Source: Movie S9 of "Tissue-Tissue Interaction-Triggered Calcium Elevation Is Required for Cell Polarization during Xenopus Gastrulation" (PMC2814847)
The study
The authors culture explants from Xenopus laevis embryos on fibronectin-coated glass, image intracellular calcium, and ask what starts the coordinated polarity of chordamesodermal cells. The explants here are animal caps cut at stage 9 and made chordamesodermal by nodal mRNA.

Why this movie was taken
It belongs to the tests of mechanical contact without a living neighbour. The edge of a silicone (Sylgard) block was scratched with a needle to make a small furrow, and the explant was placed beside it. The calcium sensor is presumably G-CaMP 4.1 (brighter when calcium rises), shown in grey in one panel. In the related figure the black area is the silicone block, and dots are authors' marks for sites of calcium flashes over 4 hours; the uniform white dots in the last frame appear to be the same kind of overlay, not cells. The frame interval and scale are not stated for this movie.

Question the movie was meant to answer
Does calcium change in the explant cells beside a notched silicone block, and if so, where and how often?

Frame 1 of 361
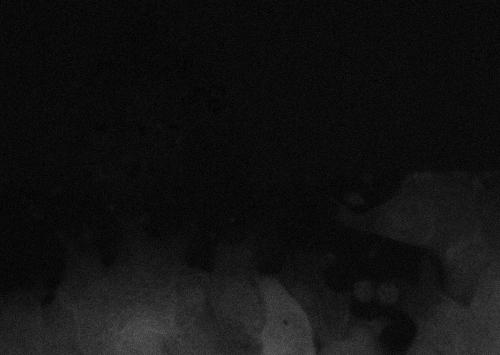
The explant is a sheet of animal cap cells that nodal mRNA has turned into chordamesoderm, the tissue that forms the notochord. In the embryo, such cells normally polarise together, elongate and intercalate to lengthen the body axis; nodal-expressing caps cultured alone show no directional polarity but gain it beside a different tissue (PMC2223072). Their resting cytosolic calcium is kept low by pumps, so opening channels in the plasma membrane or ER can produce a sharp transient, which the sensor (presumably G-CaMP) reports as a brightening. In other cells, stretch or pressure can open mechanosensitive channels. The notched silicone offers contact and confinement without a living neighbour's ligands or adhesion molecules, so flashes concentrated beside it would favour a mechanical trigger.

At the start the cells appear to be at rest. Their signal is dim and fairly even, and no cell stands out as an obvious flash. One tapered cell near the margin is moderately brighter, probably because it inherited more sensor mRNA or is thicker, though a single frame cannot exclude raised calcium. The margin is uneven: on the right a broad cell group reaches farther forward, and its leading edge is already straight, so it probably already rests against the silicone, while gaps remain between other cells. The furrow itself, still empty of labelled cells, cannot be made out by fluorescence alone.

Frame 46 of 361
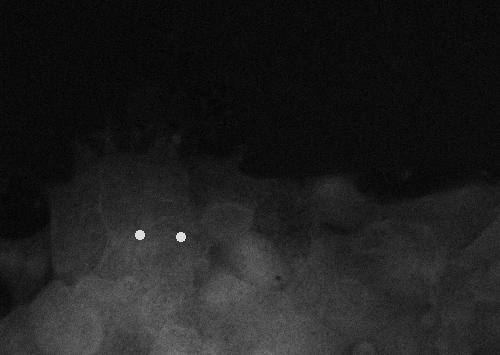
Leading cells fire the explant's first calcium flashes as the front of their group pushes toward the furrow. At frame 20 one broad cell near that front brightens for a single frame; at frame 23 the cell beside it does the same more strongly, lighting a forward-pointing process. Both have lost most of the signal one frame later, as expected when channels open briefly and pumps then clear calcium, and the authors mark both. Neighbours firing three frames apart could share strain or pass a signal, and contact or squeezing may have opened channels, but two flashes cannot establish either.

On the right the margin lies along a nearly straight line that no cell crosses, as expected of cells blocked by a wall, although part of it draws back from that line after about frame 36. The flashing group keeps going past the line as a straight-sided block with small protrusions at its front, so these cells are probably entering the furrow. Behind the margin, the gap closes as cells converge on it. The tapered cell rounds up yet stays bright for a long time, which favours a higher sensor load over a flash.

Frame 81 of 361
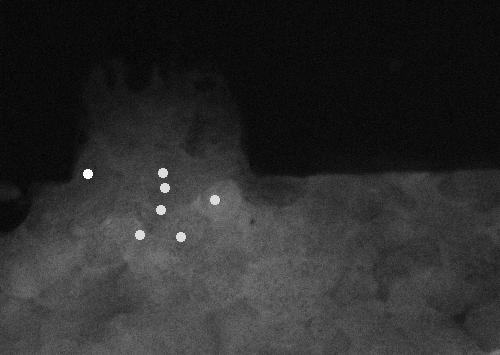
Front cells stream into the furrow while their neighbours stay stopped at the silicone face, and the flashes cluster where the sheet funnels in. The advancing group now forms a straight-sided column tipped with fine protrusions, strengthening the earlier reading of furrow entry. Along the flat face, cells that had drawn back return and make a straight edge by about frame 70.

The authors score five more flashes, seven in total, all at or just behind the furrow mouth, including one at a corner. None is marked along the flat face, although cells touch silicone there too, so contact alone may not suffice; squeezing or shear at the mouth probably adds membrane strain that opens channels. These flashes are faint and last one frame: a cell right of the mouth at frame 58, a spot at the left corner with a central cell at 59, and a central cell at 73, while the one at 53 is barely visible. Neighbouring cells mostly do not join, so signals here stay within single cells. The bright cell now beside the right-hand mark moved there already bright, so its lasting brightness is not a flash. A cell barely in view deep on the right also brightens at frame 81 without a mark. The sheet behind brightens gradually, probably from crowding or sensor accumulation.

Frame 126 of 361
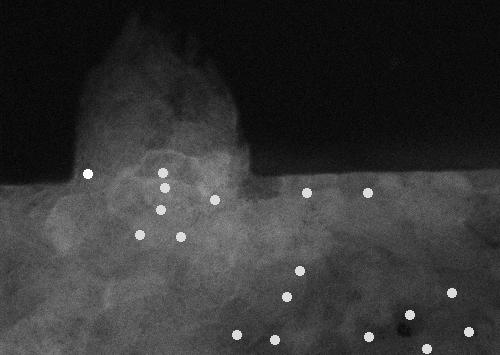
The explant fires its first group flashes, and they come from deep in the sheet rather than from the furrow mouth. At frame 92 a cluster of cells far behind the flat face on the right brightens at once, some to detector saturation, across at least 9% of the view and running out of it; one frame later about 7% of the rise remains. Two cells just behind the flat face brighten together at frame 99, and a chain of cells deep behind the mouth at frame 116, again for one frame each. The authors add eleven marks for these events, eighteen in total.

This weakens my earlier idea that squeezing at the mouth was needed. Neighbours firing within the same frame suggests shared strain or a fast signal passed between them, perhaps through gap junctions or ATP; spontaneous activity is also possible, and the order within each group is too fast to see. The brief, complete recovery fits channels closing and pumps clearing calcium.

Meanwhile the column lengthens in the furrow and its front narrows from a broad fringe to a point. The last gap on the left closes by about frame 96, leaving cells against silicone on both sides. The persistently bright cell moves forward into the mouth, and a curved bright rim spreads beside it, probably the front of cells riding over others.

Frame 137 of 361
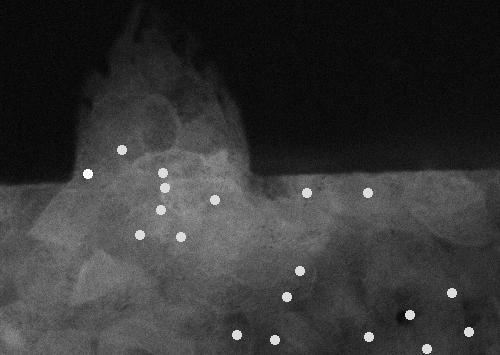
Cells in the sheet are spreading and taking on polarised shapes, while calcium activity slows to a single newly scored flash. The bright cell beside the left of the furrow mouth turns from a rounded blob into a broad wedge, its pointed corner reaching away from the furrow. Deeper in the sheet, a cell with a bright curved front unfolds into a triangle, and a broad fan-shaped edge appears near the flat face on the right. These gradual changes fit lamellipodia driven by actin assembly, probably spreading over glass or neighbouring cells. Their brightness builds with the shape change and persists, so it probably reflects cells coming into view rather than calcium.

In the furrow, the column tip creeps forward to the very edge of the view and its shoulders fray into thin processes, as cells there pull apart or narrow. The new mark, at frame 132, lies just inside the mouth and brings the total to nineteen. A small patch there, about one cell wide, brightens faintly for that frame alone, so this transient was not passed on visibly, and one flash cannot restore the case for squeezing.

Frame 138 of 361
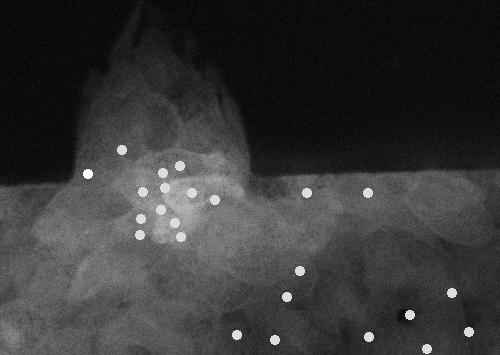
A group of neighbouring cells just behind the furrow mouth raises its calcium almost together, the first clearly visible multicellular flash at the mouth. Within one frame, a sharply outlined cell at the right of the mouth and the tapered, round-ended region behind it brighten strongly, while cells to their left brighten more weakly. Five new marks bring the total to twenty-four. The jump is too abrupt and local for the slow brightening of spreading cells, and fits channels opening in the plasma membrane or ER. The weaker cells may carry less sensor, or be caught earlier or later in their transients.

Like the group flashes deep in the sheet at frames 92 and 116, this shows neighbours firing together, through shared strain or a signal passed through gap junctions or released ATP; one frame cannot show which cell began. It also partly restores the case for strain at the mouth, although the deeper flashes still need explaining. The wedge and triangular cells on the left lose their crisp outlines, perhaps by retracting or because focus shifted.

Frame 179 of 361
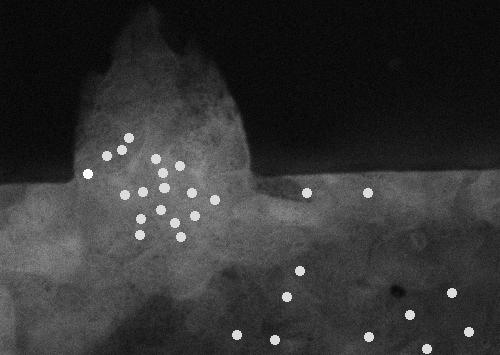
The mouth-cell group clears its calcium within a single frame: by frame 139 only about 5% of the rise remains while the cells stay in place, confirming a transient rather than a shape change. Pumps returning calcium to the ER or out of the cell would do this.

Five more flashes bring the total to twenty-nine. The one scored at frame 144 in the left of the column has no evident brightening. At frame 165 a group in the left half of the column and around the mouth brightens for one frame, moderately and with curved cell outlines, and earns four marks; its spread is too fast to follow. All eleven flashes scored since frame 126 lie here and none in the deep sheet, strengthening the case for local strain, though calcium-active cells could simply have gathered here.

The column tip has reached the edge of the view, so any further lengthening there is hard to judge, while its right flank becomes a smooth curve. Behind the mouth, the rounded rear of a brighter cell mass moves forward from about frame 159, exposing dimmer tissue. Cells arriving without the column visibly lengthening may pack together, and crowding could strain membranes.

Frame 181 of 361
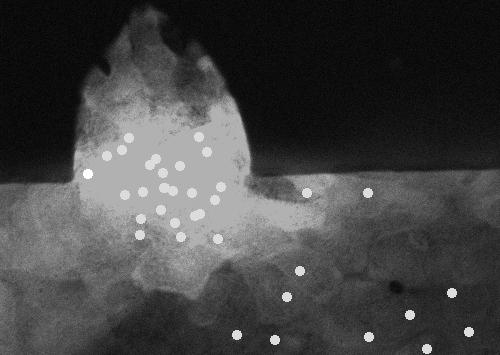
Cells around the furrow mouth launch the largest calcium event so far, which spreads from cell to cell. At frame 180 several sharply outlined cells in the right half of the column and mouth brighten at once, while a cell among them by the right flank stays dim. One frame later that cell has joined, and the signal fills the column base, reaches its left wall and extends into the sheet on the right. Detector saturation there hides differences in calcium level.

This right-to-left recruitment supports a relayed signal, probably IP3 or calcium through gap junctions, released ATP, or contraction tugging on neighbours. The origin fits local strain from confinement, but damage to one cell could also start such a wave. Column-tip cells brighten less, and the deep sheet stays mostly dim, so the relay fades or those cells respond weakly.

The authors' seven new marks, thirty-six in total, all appear by frame 180, so the marks undercount the responding cells.

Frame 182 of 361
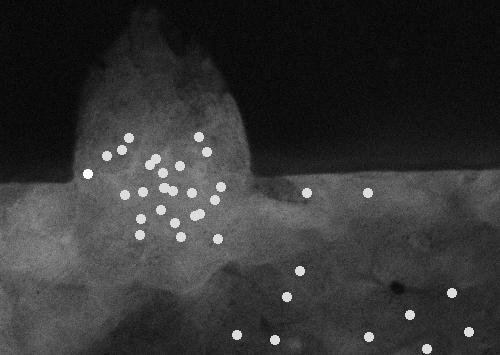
The cells around the furrow mouth end their calcium event within a single frame and return to a dim, nearly even resting signal. Cells that fired first on the right and those recruited later on the left are all dim now. If the movie spans the four hours scored in the figure, a frame lasts roughly 40 seconds, ample time for channels to close and for pumps to return calcium to the ER or out of the cell.

The relay has stopped rather than travelled on: no new cells light up in the deep sheet or along the flat face, and no marks are added. The column tip and the sheet left of the mouth also dim, consistent with weak responses there, though glow from the saturated cells could contribute.

The column keeps its outline and no cell stays bright or visibly disappears, which weakens my suggestion of cell damage without excluding a small, quickly sealed injury. Any contraction that followed is too small to see yet.

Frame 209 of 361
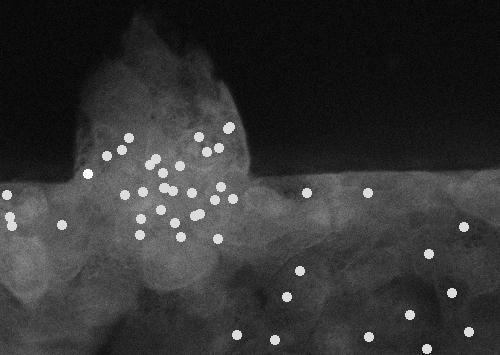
Calcium activity spreads back out into the sheet after the large event, mostly as brief local flashes. A small group in the right sheet flashes at frame 185, a cell on the column's right flank at 188, and a cell in the sheet left of the furrow at 192, the first scored there. The strongest comes at frame 202, when several cells deep behind the flat face on the right brighten sharply, some near saturation, and then dim to about a fifth of the rise one frame later. At frame 203 cells at the left edge of the view, almost at the flat face, flash in turn; this is too far from the frame 202 group to count as a visible relay. Each event is over in one or two frames, as expected when pumps clear calcium after channels close.

The authors add ten marks, forty-six in total. Six of the ten lie outside the furrow and its mouth, weakening the case for confinement strain as the only trigger; tension through the sheet or spontaneous firing could explain them.

The column still does not lengthen. Its left shoulder frays and draws away from the wall, probably as cells lose grip or contract. Behind the mouth the cell mass rounds into a smooth lobe, and a cell on the left gains a crisp outline with a point directed away from the silicone. Its brightness builds slowly and persists, so it probably reflects shape or focus rather than calcium.

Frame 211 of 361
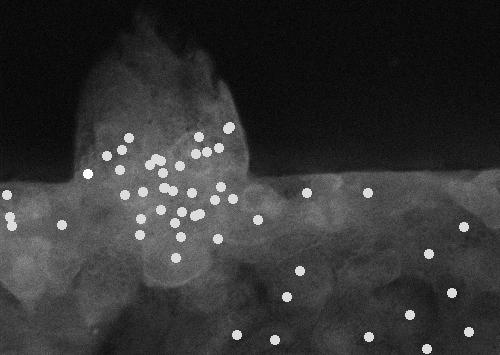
The cells at the furrow mouth fire a second large calcium event, centred farther back than the one at frames 180 to 181. At frame 210 the rounded lobe behind the mouth is brightest. Cells through the column base respond with it, as do a pointed cell on the column's left and cells just right of the mouth, while the tip and most of the deep sheet stay dim. One frame later nearly all have dimmed, as expected when channels close and pumps clear calcium. Rise and spread fall within a single frame, so the lobe may have fired first or may simply carry more sensor.

Six new marks, all in or around the mouth, bring the total to fifty-two. Repeated group firing here restores some weight to local strain, although shared coupling or excitability would also explain it.

The flash reveals a small corner at the lobe's rear, pointing away from the silicone. Afterwards the lobe looks slightly narrower and squarer, possibly from calcium-triggered actomyosin contraction, but a focus shift could look similar.

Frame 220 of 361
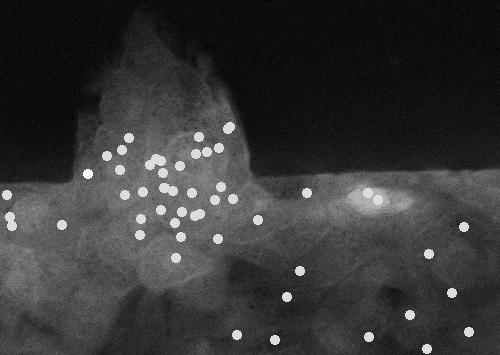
One or two neighbouring cells just behind the flat silicone face, well to the right of the furrow, fire a strong calcium flash. The region is dim at frame 219 and bright at frame 220, with a rounded, brighter part and a dimmer, tapered part that may be a second cell. The surrounding sheet and furrow mouth barely respond, so this signal has not been relayed widely, at least yet. Like the deep-sheet flashes at frames 92 and 202, it shows that squeezing in the furrow is not required, here in cells lying against flat silicone. The one new mark, fifty-three in total, sits beside an older one from the flash at frame 99, so this site has fired before.

In the column, cells on the left flank pull away from the furrow wall from about frame 215, leaving ragged processes and a narrower tip. Contraction after the frame 210 event could do this, but fraying began earlier. The rounded lobe loses its smooth outline as it blends into neighbouring tissue.

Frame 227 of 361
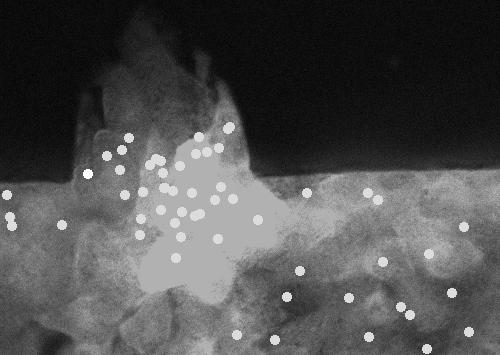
The sheet launches two calcium waves from outside the furrow, and the second reaches the mouth. The flat-face flash is relayed: by frame 221 it has spread along that face in both directions and more weakly into the tissue behind, stopping just right of the mouth. A cell deep behind the mouth also brightens then, and a neighbour nearer the lobe one frame later. Most of these cells are back near rest by frame 222, with a faint tail along the face.

At frame 226 a group deep in the sheet on the right fires, earning three new marks, fifty-six in total. One frame later this group is dimming, while cells nearer the silicone brighten and those in the mouth and right column base saturate; this wave now covers about half of the view, the widest response so far. Mouth cells therefore can be recruited by a relay, perhaps through gap junctions, as in fly wing discs (PMC5317010), or through ATP, without starting the event. They respond more strongly than the origin, probably through greater excitability, more sensor or thicker tissue. The left column and tip stay dim.

Neither spread gains further marks, so the dots probably favour initiation sites.

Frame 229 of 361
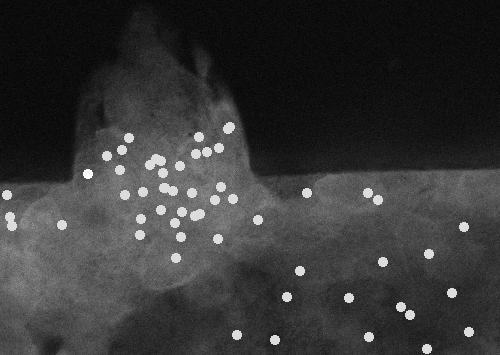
The explant passes the fading wave on to the left before it returns to rest. At frame 228 most mouth cells lose their strong signal, yet the left side of the column base and the sheet left of the furrow brighten, peaking one frame after the mouth, and a patch near the column tip brightens faintly too. This continues the right-to-left order and fits a relay that weakens with distance; less sensor or lower excitability on the left could also explain the smaller response. By frame 229 the column is at rest and only a faint glow remains in the left sheet. The steep fall and slower tail fit channels closing first while pumps clear the remaining calcium, though saturation hides the true peak.

Cells deep behind the mouth that stood out at frame 227 are dark one frame later, so the wave probably reached farther back than the saturated area. A small patch deep in the sheet on the right is still faintly bright at frame 228 and gone by 229, either a late responder or a weak secondary flash.

As the signal drops, the rounded lobe behind the mouth reappears with its rear edge almost where it was. The column also keeps its outline, so any contraction triggered by this wave is too small or slow to see yet. No marks are added.

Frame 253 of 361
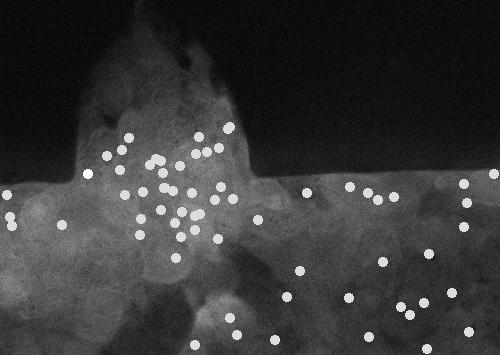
The flat-face cells, well to the right of the furrow, launch another strong calcium event, the clearest evidence yet that this stretch can fire repeatedly. At frame 237 signal saturates against the silicone and fades along the face toward the furrow and into the sheet behind; under half of the rise remains at frame 238 and none at 239. The mouth cells stay near rest, so this event did not visibly recruit them as the last wave did. At frame 241, after this return to rest, cells at the far right edge flash again weakly, a new response rather than slow clearance. Repeated firing where cells press on flat silicone further weakens confinement as a requirement, though contact or sheet tension could still contribute.

Deep in the right sheet, the small patch that lingered after the last wave flashes again at frame 230. At frame 253 a rounded cell group deep behind the mouth brightens abruptly and earns two new marks, which fits a local transient. The authors add nine marks overall, sixty-five in total, only one of them near the mouth.

The column barely advances while gaps open in its flanks, and the lobe behind the mouth narrows, probably from cells pulling apart or rearranging.

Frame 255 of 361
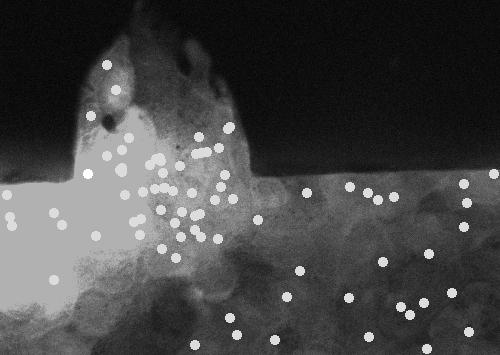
The explant fires a calcium event that sweeps from behind the furrow mouth into the sheet on the left, saturating a wider patch of cells than any before, although the wave at frame 227 lit more of the explant overall. At frame 253 the rounded deep group is bright; by frame 254 it has dimmed while the mouth lobe, right column base and a rounded cell at the right corner light up. One frame later those cells are fading, while the left column and the sheet along the left face saturate.

This order fits a relay through gap junctions or released ATP, possibly starting in the deep group, though a separate source on the left or beyond the view is possible. The left sheet can clearly respond strongly, so its weaker responses before were not simply lack of sensor or excitability.

A tapered cell near the column's left tip also brightens, while the central tip and most of the right sheet stay dim. Fourteen new marks, seventy-nine in total, span the mouth, left column and left sheet. No contraction is visible yet.

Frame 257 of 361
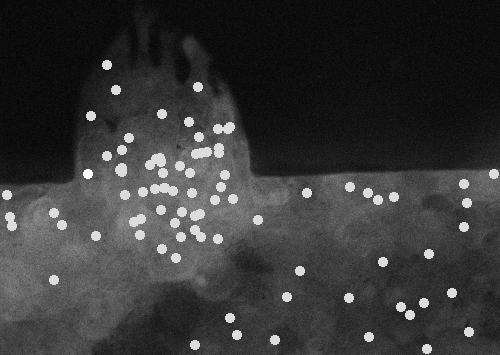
The explant's calcium event swings back into the right side of the column, then ends. At frame 256 the left column and left sheet have lost their saturating signal, while the right flank becomes brightest and the finger-like tip cells brighten too. Cells near the right base had lit at frame 254 and begun to fade, so some may have fired twice, through a returning relay or a fresh start there; the new activity also reaches farther up the column, so previously unfired cells may carry it. Six new marks, all in the column, bring the total to eighty-five. By frame 257 the column is near rest and only a weak glow lingers in the left sheet, as pumps finish clearing.

The tip also changes shape: new gaps separate its processes and persist after the signal falls, while a small hole on the left narrows. The timing fits calcium-triggered actomyosin contraction, the best hint so far; in Xenopus epithelia, contraction triggered by cell lysate starts within 10–20 s and lasts about 2 min (PMC12516192), a similar pace if frames are roughly 40 s apart. Earlier fraying or a focus shift could contribute.

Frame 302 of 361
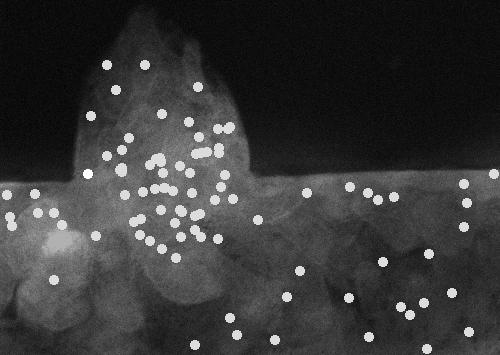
The explant falls back to sparse, local calcium flashes while its cells rearrange. At frame 268 a spindle-shaped cell at the column tip brightens sharply for one frame, so leading cells can fire alone. Cells behind the left silicone face brighten at frame 277 and more strongly at 278, and are at rest by 279; a narrow group at the rear of the mouth flashes weakly at 282 to 283, and cells at the left face again at 291. Five marks score these, ninety in total. None is passed on visibly, so strong signalling in the preceding event did not leave the tissue ready to relay every flash. At frame 302 a cell in the left sheet saturates, with a weaker glow around it; it was unremarkable one frame before, a fresh transient whose spread is not yet clear.

In the column, cells close the gaps between the tip processes by frame 265, so those gaps were at most a brief contraction, weakening my last note's hint. The tip then tapers as its shoulders draw away from the walls, probably by cells converging or losing grip. Behind the mouth, the lobe extends backward, and from about frame 279 the smooth left sheet resolves into rounded masses. These slow changes may reflect cortical tension rounding cell groups, or deeper cells coming into view, so calcium need not have driven them.

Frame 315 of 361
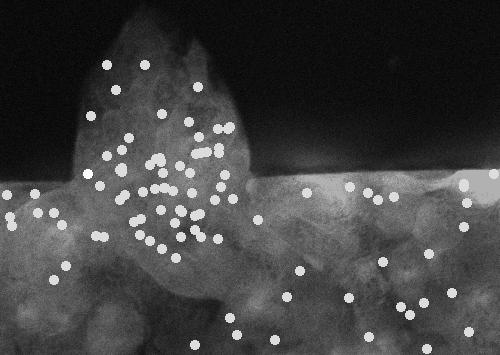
The explant relays the left-sheet transient toward the furrow, then fires again along the flat face on the right. At frame 303 brightening spreads from the first left cell through much of the left sheet and into the left base of the column, and four new marks follow that path; one frame later all these cells are near rest. The two-frame order fits a signal passed through gap junctions or released ATP, and it fades before reaching the right column.

From frame 304 to 313 the explant is nearly quiet. At frame 314 cells at the far right saturate against the silicone, with weaker neighbours behind them, and the single new mark, ninety-five in total, sits there. At frame 315 the far-right cells stay saturated, another group nearer the furrow brightens strongly, joined by a thin signal strip along the face, and much of the deep right sheet brightens weakly, while the column stays near rest. The event therefore starts at the far right and moves along the edge. Repeated events here suggest a lasting excitable or strained region.

Meanwhile the left sheet's rounded masses merge and the lobe behind the mouth broadens, probably as cells spread or rearrange.

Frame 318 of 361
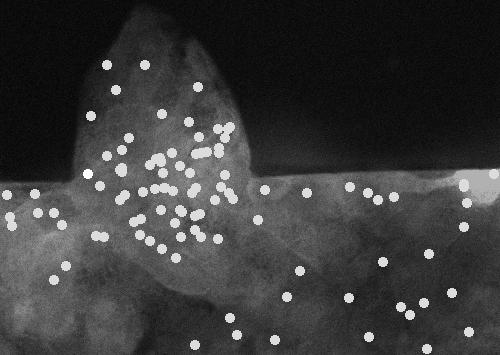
The flat-face event travels into the furrow and fades there, but the far-right cells do not recover with it. At frame 316 signal fills the strip along the face and saturates the mouth and right column, lighting the tip cells as well, while the deep right sheet is already dimming. This order fits a right-to-left relay through gap junctions or released ATP, as in the wave at frames 226 to 227, and follows from the far-right start at frame 314. The left flank of the column responds only modestly and, in places, one frame later, at 317, while the rest of the column keeps a faint glow that is nearly gone by 318.

The far-right cells stay saturated from frame 314 through 318, far longer than the mouth cells, although the saturated patch slowly shrinks. Sustained calcium entry, slow clearance or membrane damage could explain this; their outline has not obviously collapsed.

Five new marks, one hundred in total, lie in the column and around the mouth, including its right corner. Within a frame of the wave, the notch outside the right tip process fills and the flank smooths, possibly through contraction and relaxation, though similar gaps have closed before.

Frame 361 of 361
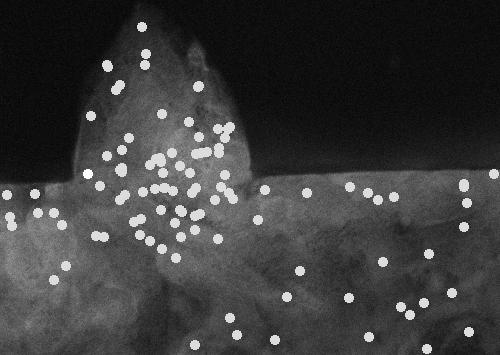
The far-right cells finally clear their long calcium signal, and the explant ends the movie near rest. The saturated patch shrinks from about frame 322, is a tapered remnant against the silicone at 325 and is gone by 327; at frame 326 a neighbouring stretch of the face flashes briefly, and at 333 a wider, weaker response appears between there and the mouth, both unmarked. Full recovery without visible cell loss makes lethal damage unlikely; prolonged calcium entry, repeated firing or a wound that resealed remain possible.

Five new marks, 105 in total, all lie in the front half of the column. Cells near the left of the tip brighten faintly at frame 337, and at frame 353 the whole tip, including the right process, flashes clearly for one frame while the column base stays at rest. Leading cells can therefore fire as a group without a wave arriving from behind. Over the whole movie, marks are densest in the furrow and its mouth, consistent with local strain, but this may partly reflect cell crowding, and flat-face and deep-sheet events show that confinement is not required.

The column keeps its tapered form, while a rounded cell outline emerges at its right process. Dark gaps open along the left silicone face, probably as cells retract, and the lobe's rear edge blends into the sheet.

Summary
Nodal-induced chordamesoderm cells keep resting calcium low, so opening channels in the membrane or ER gives brief transients that pumps clear. Here the explant, already against the silicone on the right, sent a column of cells into the furrow while neighbours stopped at the flat face. The column lengthened until its tip reached the edge of view near frame 135, then showed little further advance and tapered. Early flashes, from frame 20, were single cells lit for one frame. The first multicellular flashes came from the deep right sheet at frame 92 and behind the mouth at 116, then at the mouth at 138. Larger events followed at frames 180–181, 202 and 210, along the flat face at 220–221 and 237, and from deep sheet to mouth and weakly to the left sheet at 226–228, the widest, covering about half the view. Another swept the mouth, left sheet and column at 253–256. A far-right flat-face event at 314 entered the furrow at 316, and the column tip flashed alone at 353. Most cells recovered within one or two frames. Successive recruitment fits a relay, perhaps through gap junctions or released ATP. No lasting contraction could be tied to a wave, and the explant ended near rest.

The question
Calcium clearly changes in explant cells beside the notched silicone. About 105 flashes are marked over 361 frames, or 26 per hour if the movie spans four hours, but they fall in only about 42 frames because groups fire together. Nearly every marked frame shows a brightening at its marks. The rate climbs from 6 marks in the first 60 frames to 29 in frames 241–300, then falls to 15. About two thirds lie in the furrow and its mouth (37 and 32 marks); others lie along the flat face and deep in the sheet (frames 92, 202, 220, 226, 237, 314). The movie therefore answers whether and where clearly, and how often approximately, since overlapping dots, unmarked responses (frames 326, 333) and relayed cells make counts uncertain. It only partly supports a mechanical trigger: there is no silicone-free comparison, crowding may raise furrow counts, and deep-sheet flashes show direct silicone contact is not required. The study's needle-push movie (S7) does show poking can start a spread to a few neighbours.

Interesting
First, mouth cells both fire as a group (frames 138, 180, 210) and join waves from elsewhere (226–227, 314–316). They may be an excitable hub, though thicker tissue or more sensor could mimic this. I am moderately sure; ratiometric imaging, with gap junctions or ATP receptors blocked, would test it.

Second, far-right flat-face cells stayed saturated from frame 314 to about 324, while mouth cells recovered within two frames. Prolonged entry, repeated firing or a resealed wound could explain this. The difference is clear, its cause is not; a membrane-impermeant dye and faster imaging would separate these.

Third, neighbours fired together by frame 92, but spread from one frame to the next first appeared at 180–181, after the column had reached its full visible length. Coupling or excitability may mature, or packing may build strain; earlier spread could also have been too fast for this frame rate. I am fairly sure of the timing in this one explant, but not of the cause. Replicates, faster imaging, explants placed against silicone at different ages, and laser cuts to release tension would test it.

